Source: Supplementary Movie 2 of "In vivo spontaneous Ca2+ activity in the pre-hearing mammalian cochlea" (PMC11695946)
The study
The authors surgically expose the apical coil of the cochlea in live, isoflurane-anaesthetised mouse pups, leaving the membranes that seal the cochlear partition unbroken. They use two-photon microscopy to follow calcium in inner hair cells (IHCs, the primary sensory receptors), supporting cells and afferent nerve terminals before the onset of hearing (about postnatal day 12).

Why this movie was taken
It is part of the description of IHC activity in vivo, without any applied stimulus. The mouse is P8, GCaMP6f(fl/fl) Myo15-Cre(+/-), so the calcium sensor GCaMP6f is driven mainly in hair cells. Single greyscale panel; brighter means higher calcium. In this study the focal plane was set at the level of the IHC nuclei. The file opens with a title card; afterwards a clock in seconds is printed at top left, reading 456 s at the end. Playback is 3x real speed. Scale bar 10 µm. Moments where the movie seems to freeze are motion artefacts (for example from breathing) replaced with still images.

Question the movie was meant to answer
When and where does calcium change among the IHCs in the field, and how do changes in one cell relate to those in its neighbours?

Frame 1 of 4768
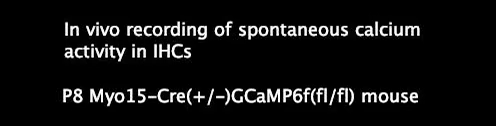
Inner hair cells stand in a single row along the cochlear spiral, wrapped by supporting cells and contacted at their bases by afferent terminals of spiral ganglion neurons. In the mature ear they turn sound into graded glutamate release, but at P8, several days before hearing begins, they are known from other work to fire calcium action potentials of their own. Depolarisation opens CaV1.3 channels, calcium enters, mainly near the basal synapses, and potassium channels repolarise the cell. Studies largely in isolated tissue indicate that ATP released by neighbouring supporting cells triggers chloride efflux and a rise in extracellular potassium, which can depolarise several adjacent hair cells together. The resulting bursts are thought to help refine the auditory pathway before sound can drive it.

Here GCaMP6f, driven by Myo15-Cre, will report calcium mainly in hair cells. It is slower than single spikes, so a brightening probably sums a burst of them. Because the cochlear partition stays sealed and the pup is alive, the movie can test whether such activity arises without a stimulus, and whether neighbours act together or alone.

This frame is only the title card, naming the P8 genotype, so it shows no cells and the row's starting calcium state is still unknown.

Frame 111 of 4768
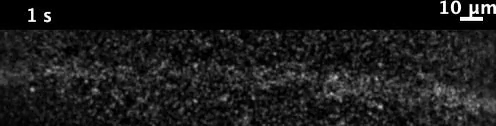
At the first live view, 1 s on the clock, most of the inner hair cell row is close to resting calcium. The row shows only as a faint GCaMP6f band barely above the noise, running the length of roughly 200 µm of the apical coil, enough for about twenty-five cells. GCaMP6f is dim when calcium is low, so these cells are probably between bursts: outward potassium current holds CaV1.3 channels mostly closed, while calcium pumps and buffers clear what leaks in.

A patch about one cell wide, roughly two-thirds of the way along the row, and a stretch near one end are somewhat brighter. These cells might hold more calcium or be finishing a burst, but uneven sensor expression or a row tilted through the focal plane would look the same. With no earlier live frame, no calcium event can be claimed; this serves as a provisional baseline for judging later rises.

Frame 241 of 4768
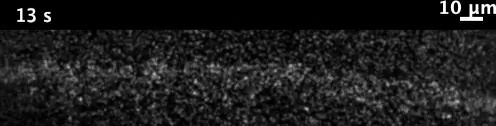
A short burst of calcium activity swept through part of the hair cell row without any stimulus. The cells stayed near rest until 7 s, but by 9 s about six adjacent inner hair cells in mid-row were bright, along with one separated cell about two-thirds along and another near the far end. A further separated cell on the near side joined at 10 s. They were dimmer at 11 s and mostly back to baseline by 13 s. Calcium shows as rings around dark nuclei, so GCaMP6f is mainly reporting the cytoplasm, probably filled through CaV1.3 during repeated spikes and then cleared by pumps and buffers.

The shared timing fits a common depolarisation, probably potassium or ATP from supporting cells, which this movie does not report. The dim cells between the active ones argue against simple spread along the row; they may have stayed below threshold, or express less sensor.

The single-cell patch at 1 s had faded within seconds, so fading calcium or tissue movement now seems likelier than uneven expression.

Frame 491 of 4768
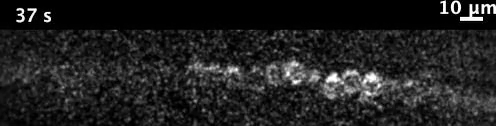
A second spontaneous burst recruited a contiguous stretch of the inner hair cell row. No group was active from 14 to 36 s, but single cells were: at 31 to 32 s one cell just past mid-row brightened while its neighbours stayed dim, and another on the near side of mid-row was weakly raised from 30 s. In isolated cochleae, hair cells fire brief calcium transients on their own, while bursts shared by neighbours mostly follow supporting-cell waves [PMC6077211], so that lone activity was probably the cells' own.

The burst showed first at 37 s in the outermost cell of a trio about two-thirds along. Within about 1 s five cells from just past mid-row outward were bright rings around dark nuclei, with a weaker cell between the inner pair and the trio, probably through CaV1.3 spiking. The trio was ahead of the pair, so recruitment probably ran back toward mid-row, though very quickly.

Cells on the mid-row side of this group brightened only as a thin strip, perhaps because the focal plane cuts them differently, while both ends of the row stayed dim. This bounded patch fits a local depolarisation, possibly potassium from nearby supporting cells.

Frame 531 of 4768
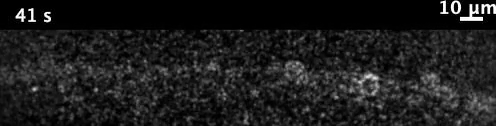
The second burst is ending, and the inner hair cells leave it on different schedules. The pair nearer mid-row brightened further by 38 s while the trio stayed active, and a weaker cell just beyond the trio joined at 38 to 39 s. The thin mid-row strip was already fading by then. Most of the group dimmed at 39 to 40 s, so the calcium fell over about 2 to 3 s. GCaMP6f itself usually decays faster, so this probably reflects spikes thinning out as pumps and buffers clear calcium.

By the later 41 s view, one cell of the pair and the outermost of the trio remain as distinct rings, while their immediate neighbours are near rest. A shared depolarisation may start the burst, but each cell's excitability probably sets when it stops. The outermost cell looks clearer than moments before; a brief renewed burst is possible, but tissue movement blurred the preceding view. A faint patch of cells toward the far end is too weak to call an event.

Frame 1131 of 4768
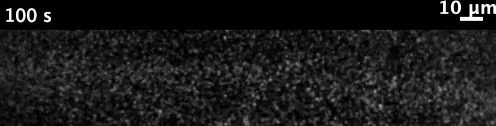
While the rest of the row returns to rest after the second burst, one inner hair cell keeps firing on its own. The outer cell of the mid-row pair, still a ring at 41 s, stayed active until about 57 s, with calcium peaking near 44, 49 and 53 s and only partly clearing between peaks. Its neighbours stayed near baseline, and the outermost cell of the trio faded. Renewed peaks mean repeated firing, probably through CaV1.3, rather than slow clearance. A shared potassium rise would be expected to reach the neighbours too, so higher intrinsic excitability, or a very local input, seems likelier; in isolated cochleae hair cells can burst without a supporting-cell wave [PMC6077211].

That cell is dim by 61 s. From 72 to 77 s about three adjacent cells at the extreme far end filled with calcium, one slightly ahead of the others, while the rest of the row stayed quiet. They sit at the edge of the field, so this may be the visible margin of a larger burst. One mid-row cell was weakly raised at about 77 to 82 s, and the row was then mostly at rest to 100 s.

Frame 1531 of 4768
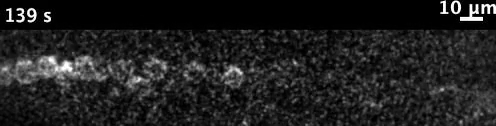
A third, larger burst has recruited the end of the inner hair cell row that sat out the second one. Activity before it was sparse. One mid-row cell brightened briefly at about 117 s and again from 127 s; between 127 and 131 s two separated cells at the far end and an adjacent pair roughly three-quarters along were also active, with quiet cells between. The others had cleared by 133 s, while the mid-row cell stayed weakly raised until about 135 s.

At 138 s that cell brightened again together with a patch at the near end. Within about 1 s some eleven cells, spanning about 100 µm from the near end to that mid-row position, were bright around dark nuclei, while most cells beyond stayed near rest. These end cells therefore carry GCaMP6f, so their earlier silence probably meant they were not recruited.

Recruitment was close to simultaneous, which fits a broad potassium rise, or several sources, better than a slow front creeping from cell to cell. The signal is strongest at the near end, fitting a source there, though focal plane and sensor level could contribute. The mid-row cell's head start suggests that it is more excitable.

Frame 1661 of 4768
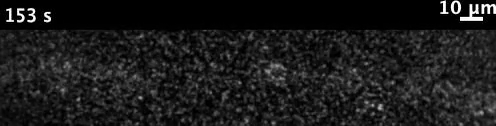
The third burst moved on along the inner hair cell row before it ended. By 141 s, while the near-end cells were still active, GCaMP6f calcium had risen in two cells just past the mid-row "boundary" cell; by 142 s another roughly three-quarters along had joined, then its neighbours by 143 s, all near rest at 139 s. Weak cells inside the active stretch filled in as well. By 144 s one of the mid-row pair was the brightest in the row and its outer neighbour had joined, as the near end dimmed. The mid-row cell was therefore probably part of an advancing edge, not a fixed limit.

The edge advanced some 60 to 70 µm in 3 to 4 s, roughly 20 µm/s, skipping cells on the way. Purinergic-sensitive calcium waves in adult cochlear explants averaged about 7 µm/s [PMC6312409], so a travelling potassium rise is possible but a broad input with different delays fits too, and the gaps suggest that excitability also matters.

Calcium cleared unevenly, with one near-end cell lasting nearly as long as the late recruits, and the row was almost at rest by 150 s. From 151 to 153 s the inner cell of the pair formed a ring while its neighbours stayed quiet, which suggests its own firing.

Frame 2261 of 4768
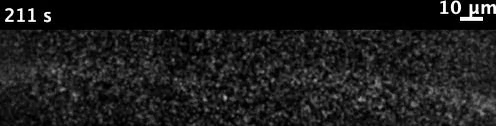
The inner hair cell row is mostly at rest after the third burst, from 162 to 211 s, but two small events break the lull. From 174 to 176 s one cell near the near end formed a ring, with weaker rises in two or so cells close by, and from 183 to 185 s one cell near the far end brightened. Neither grew into a group burst, so these were probably the cells' own firing or a weak local input that stayed below threshold in most neighbours. The mid-row cell that brightened alone at 152 s was dim by 162 s, so its firing was brief too. In the other cells calcium pumps have probably restored baseline, with CaV1.3 channels mostly closed until another depolarising input arrives.

Bursts seen near 9, 37 and 139 s, then this lull, suggest irregular triggering rather than a steady pacemaker.

The far end keeps a faint haze throughout the lull, so the brighter end stretch at 1 s may have been standing background rather than a fading burst.

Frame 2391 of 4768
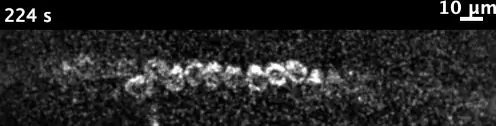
A fourth burst has recruited a long, nearly unbroken stretch of the inner hair cell row within about 1 s. No cell stood out at 222 s. At 223 s six adjacent cells on the near side of mid-row had filled with calcium, and by 224 s about twelve neighbours, spanning about 95 µm, were bright rings around dark nuclei, probably through CaV1.3 spiking. The cells just past mid-row, which joined second, are now the brightest; those at the near end are only weakly active, and the far end stays near rest.

The active edge crossed some 40 µm in under a second, more than twice the pace of the third burst. A broad potassium rise reaching cells with different delays, several sources acting together, or faster coupling between cells seems likelier than a slow supporting-cell wave. Cells once recruited in separate bursts now fire together, so burst groups are not fixed. The continuity also makes missing sensor a less likely cause of the mid-row gaps in earlier bursts.

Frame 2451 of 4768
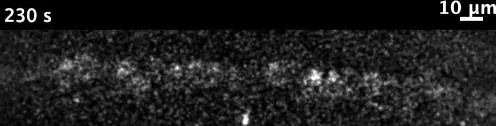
The fourth burst spread toward both ends of the inner hair cell row while its earlier part was already ending. By 225 s cells had filled with calcium beyond the edge seen at 224 s, and by 226 s more had joined, the outermost as a bright cap, with a faint ring farther on. Two or three cells toward the near end also gained calcium from 225 s and stayed raised. The far edge advanced roughly 40 µm in about 2 s, similar to the third burst and in the same direction. This fits a fast broad onset followed by a travelling depolarisation, perhaps potassium released by supporting cells, and the far end's rest at 224 s now looks like delay.

Many mid-row cells were fading by 226 s, while the brightest trio held until then and dimmed by 228 s. Several near-side cells rose again at 227 to 228 s, so a cell may fire more than once within a burst. At 230 s, two adjacent cells at the former edge remain the most active. Recruitment order explains only part of this, because cells that joined later faded sooner, so excitability or local potassium clearance probably also sets burst duration.

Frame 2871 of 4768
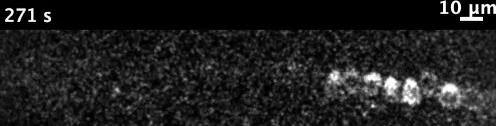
A fifth spontaneous burst has recruited the far third of the inner hair cell row on its own. The fourth burst had cleared by 237 s, and no cell stood out from then to 267 s. At 268 s two adjacent cells about two-thirds along lit up, followed within a second by the outermost cell, some 50 µm away. By 270 s the cells between had filled, and by 271 s about seven neighbours, spanning some 55 µm, held raised calcium around dark nuclei, probably through CaV1.3 spiking.

Mid-row and the near end stayed dim throughout, so no front arrived from there; a depolarising source, perhaps potassium from supporting cells, probably acted locally. The outermost cell fired before the cells between, so a single front moving from cell to cell does not explain the order. Two local inputs, or one broad input meeting cells of different excitability, would.

Two cells inside the group are weak at 271 s, for different reasons. The second cell had peaked a second earlier and was already fading, while the one just inside the outermost cell had only just begun to rise.

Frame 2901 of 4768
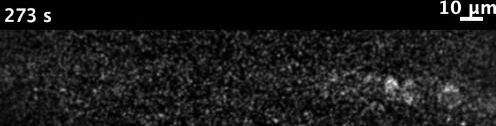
The far-end inner hair cells are ending the fifth burst where they stand, without passing it on. Within about 2 s, most of the seven cells lost the calcium that had filled them at 271 s, while mid-row and the near end stayed at rest. Activity therefore did not travel back toward mid-row, and the burst began and ended inside the far third, which fits a local source.

The two weak cells and the third cell of the group dropped out first, by 272 s, and the cell that had led the burst faded with them, while two adjacent central cells and the outermost one kept bright cytoplasm. By 273 s the inner of the central pair is clearest, and its partner and the outermost cell are dim. Spiking has probably slowed, letting pumps and buffers outpace CaV1.3 entry, with each cell stopping at its own time. The outermost cell started early yet lasted, so order of recruitment does not fix the order of ending. The brief dip and partial return of some cells around 273 s probably reflects tissue movement, so renewed firing cannot be claimed.

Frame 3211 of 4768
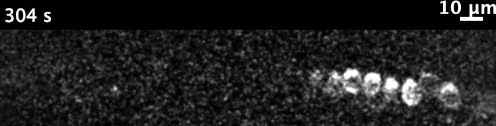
A sixth spontaneous burst has recruited the far third of the inner hair cell row again, about 35 s after the fifth began there. The cells had returned to baseline by 279 s, and none stood out up to 302 s. At 303 s only weak patches showed within the far third, clearest in one central cell. About 1 s later some eight neighbours, spanning roughly 60 µm, held raised calcium around dark nuclei, probably through renewed CaV1.3 spiking, while mid-row and the near end stayed at rest.

Activity confined to nearly the same stretch twice running, with no front arriving from mid-row, strengthens the case for a local depolarising source, perhaps supporting cells there releasing ATP and raising potassium. Recruitment so nearly together suggests that the input reached most of these cells at once.

The cell just inside the outermost one is only a faint ring, as it was dim between active neighbours at 273 s. This probably reflects lower excitability, less sensor or a different focal depth. The two cells at the mid-row edge are also weaker and rose slightly after the centre, which fits input fading with distance from it.

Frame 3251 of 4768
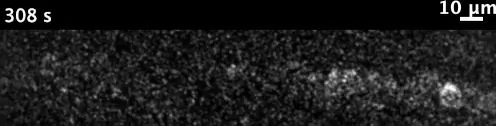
The sixth burst widened in both directions and then collapsed. Within about 1 s, by 305 s, two inner hair cells beyond the mid-row edge weakly gained calcium and two more joined past the outermost cell, so activity reached roughly 20 µm further on each side. Spread both ways fits a local depolarising source, probably potassium released by supporting cells, better than a front arriving from mid-row.

The faint cell just inside the outermost one became a clear bright ring at 305 to 306 s. Its dimness at 304 s therefore reflected later recruitment, perhaps from lower excitability, rather than too little sensor or poor focus.

The added mid-row cells faded first, and most central cells were dimming later in 306 s. By 308 s the outermost of the original eight alone remained a distinct ring, with only weak calcium near the mid-row edge. Pumps and buffers have probably overtaken CaV1.3 entry elsewhere. That cell was already dim late in the fifth burst, so which cell lasts longest is not fixed. Faint near-end patches from 307 s are too weak to call a new event.

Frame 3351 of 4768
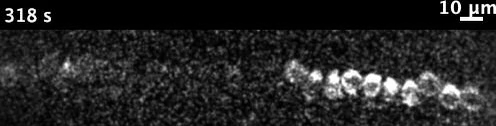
A seventh burst has recruited the far half of the inner hair cell row, only about 14 s after the sixth appeared, and activity at the near end came first. The last cell to hold calcium in the sixth burst was nearly dim by 309 s, and the row was close to rest from 311 to 314 s. At 315 s about three near-end cells brightened, and by 317 s the next cells inward had followed, an advance of some 40 µm at roughly 20 µm/s that stopped short of mid-row and had largely faded by 318 s.

At 316 s the cell that had outlasted the sixth burst brightened alone in the far group. By 317 s most of its neighbours had joined, and by 318 s about ten, spanning roughly 85 µm from just past mid-row, had filled with calcium. The leading cell may sit near the source or be more excitable. A front from it would need some 75 µm/s, so a broad potassium rise or several sources seem likelier than a slow wave.

Mid-row stayed quiet between the two groups, suggesting separate local inputs. The cell just inside the leader is again dimmer than most neighbours, which fits its late recruitment in the sixth burst.

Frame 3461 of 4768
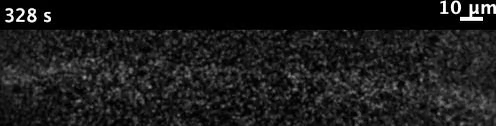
The seventh burst spread back toward mid-row and was followed by near-end activity, so within about 7 s nearly the whole inner hair cell row took part. By 319 s another cell had joined at the inner edge, and three mid-row cells, quiet at 318 s, had gained calcium almost together across a weak gap. Spread can therefore run opposite to the third and fourth bursts, which argues against a fixed direction.

The far group collapsed between 321 and 324 s, as about eight near-end cells became active again. Three adjacent cells well inside the near end rose first, at 322 s; activity then widened to both sides by 323 to 324 s, and mid-row brightened weakly again at 325 s. The cells between the mid-row trio and these starters were silent until later, so a front crossing from mid-row does not fit, and a second local source at the near end is likelier.

The cell that led the far group was also its last clear ring at 324 s, fitting higher excitability or closeness to the source. Its dim inner neighbour brightened by 319 s, again a late recruit. By 328 s the row was at rest, with calcium clearance outpacing CaV1.3 entry.

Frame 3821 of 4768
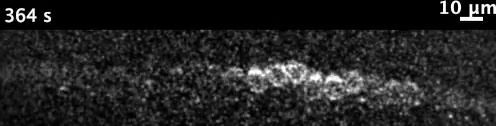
After roughly half a minute near rest, an eighth spontaneous burst has recruited the middle of the inner hair cell row and part of its far half. No cell formed a clear ring from 328 to 361 s. At 362 s two cells just past mid-row lit up with the cell between them still dark; within about 1 s the group around them had filled, and by 364 s about six neighbours, spanning roughly 50 µm from mid-row, held high calcium around dark nuclei, probably through CaV1.3 spiking.

One cell on the mid-row side is weaker, and two farther out joined only at 364 s, weakly, while the near end stays near rest. This profile fits a depolarising source near the bright cells, perhaps potassium from supporting cells, with the outer cells reached later or less strongly. The dark cell between the two leaders suggests that excitability decides which cell responds first.

Several cells carry a bright cap on one side of the nucleus, probably where the plane cuts thicker cytoplasm, though uneven calcium is possible. A longer pause after two closely spaced bursts again argues against a steady pacemaker.

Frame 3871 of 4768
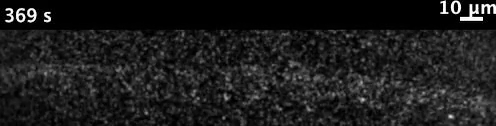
The eighth burst ended close to where it began, and its core cells lost calcium almost together. The two weak outer cells, which had joined last at 364 s, were still raised at 365 s and had mostly faded by 366 s, while the six-cell core stayed active and no neighbours beyond them filled with calcium. Late, weak and brief recruitment fits weaker depolarising input, or earlier clearance of potassium, away from the core.

The core dimmed through 367 s, and by 368 to 369 s no ring remained. This near-common ending suggests that a shared input was withdrawn, letting potassium currents stop the spikes and calcium clearance outpace CaV1.3 entry. Earlier bursts ended more raggedly, with one cell often outlasting the rest; here the innermost core cell and a central one are only slightly later.

The cap in that central cell kept its place as calcium fell, which fits thicker cytoplasm in the plane, though sustained local calcium entry is possible. The near end showed no clear activity.

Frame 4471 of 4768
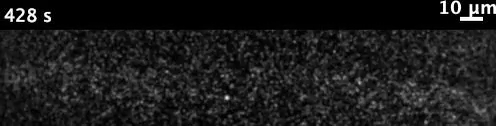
A ninth spontaneous burst recruited the near end of the inner hair cell row, only about 17 s after the eighth began in mid-row. From about 380 s roughly seven neighbouring near-end cells, spanning some 50 µm, filled with calcium within about 1 s, probably through CaV1.3 spiking. One or two cells on the near side of mid-row joined weakly at 382 s, while the far half stayed at rest. Most faded from 384 s, and one near-end cell lasted until about 386 s. These cells took little part in the eighth burst, so a separate local depolarising input, perhaps potassium from supporting cells, seems likelier than a continuation of it.

From about 395 to 401 s one cell at the extreme far end was raised, with a weak glow in its outer neighbour. The cell may have fired alone, but it sits at the edge of the field, so it could equally be the visible margin of a group burst beyond it. A single cell in the far third brightened briefly at 387 and 399 s.

No other clear activity followed up to 428 s, which again fits irregular triggering by intermittent depolarising input.

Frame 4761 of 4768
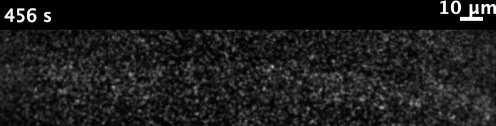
The inner hair cell row stays at rest to the end of the recording. No cell forms a clear ring of raised calcium from 428 to 456 s, so CaV1.3 channels are probably mostly closed.

No group burst has appeared since the near-end one cleared at about 386 s, apart from activity in the far-end cell near 398 s. This lull is shorter than the stretch between the second and third group bursts, so it need not mean that the cells are failing. The row's resting glow fell by about half over the movie, so some bleaching, focal drift or a lower resting calcium is possible, yet the eighth and ninth bursts still showed clearly.

Over the whole movie, nine group bursts began roughly 12 to 100 s apart and recruited different, overlapping sets of neighbours, while a few cells were also active alone. That pattern fits intermittent, local depolarising input, probably from supporting cells, acting on hair cells of differing excitability that can also fire by themselves. The source itself is not visible here, because GCaMP6f reports mainly the hair cells.

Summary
Before hearing begins, inner hair cells generate their own calcium signals: depolarisation opens CaV1.3 channels, calcium enters during spikes, potassium currents stop the firing, and pumps and buffers restore rest. Work largely in isolated cochleae suggests that ATP-triggered potassium release from supporting cells helps neighbours fire together [PMC7015667], while single cells can also fire alone [PMC6077211].

In this live P8 pup, GCaMP6f showed a mostly resting row interrupted by nine unstimulated group bursts, beginning at about 9, 37, 139, 223, 268, 303, 316, 363 and 380 s. Most lasted several seconds and recruited about five to more than ten neighbours. The third filled about 100 µm of the near end within about 1 s and moved past mid-row by 141 s. The fourth recruited about twelve cells within about 1 s, then extended toward both ends. The fifth and sixth were centred in the far third; around the seventh, nearly the whole row took part, with separate near-end activity before and after the far group. The eighth ended almost together in its core, and the ninth was confined mostly to the near end. Apart from a far-end cell near 398 s and brief single-cell flickers, no later activity was seen up to 456 s.

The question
The movie answers this well for timing and place, less so for cause. Calcium rises intermittently and anywhere along the row, usually in groups of neighbours whose membership overlaps but changes (frames 241, 491, 1531, 2391, 2871, 3211, 3351, 3821, 4471). Neighbours often rise within about a second of each other, yet they may join late, stay weak or stop at different times (frames 531, 1661, 2451, 2901, 3251, 3461, 3871). Some cells were also active without visibly active neighbours, one of them firing repeatedly for about 14 s after its group had stopped (frames 491, 1131, 1531, 2261). Frame 4761 shows the row at rest. Order within the fastest onsets, under about a second, is unresolved, and the source of the coordination is not visible.

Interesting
1. Recruitment has no fixed direction or speed. The third burst's edge advanced at roughly 20 µm/s, the sixth widened both ways, and the seventh filled about 60 µm of its far group in under a second. The fifth lit two places some 50 µm apart before the cells between. Travelling waves and broader inputs may coexist. I am fairly confident of the variety, less of the speeds. Faster imaging of hair cells and supporting cells together, with purinergic block, would test this.

2. Two adjacent far-end cells behaved differently: one was early in the fifth burst, led the far group in the seventh and outlasted its group in the sixth and seventh, while its inner neighbour was a late recruit in all three. They may differ in excitability or in distance from the source. Confidence is moderate, with few bursts. Tracking onset ranks over longer recordings, then patch-clamping comparable cells in isolated tissue, would help.

3. The far third was active three times between 268 and 324 s, then joined only partly at 364 s, while the near end fired around 316, 323 and 380 s. Local sources may be active for a time and then fall quiet. Confidence is low to moderate. Imaging supporting-cell calcium or extracellular ATP there would test it.

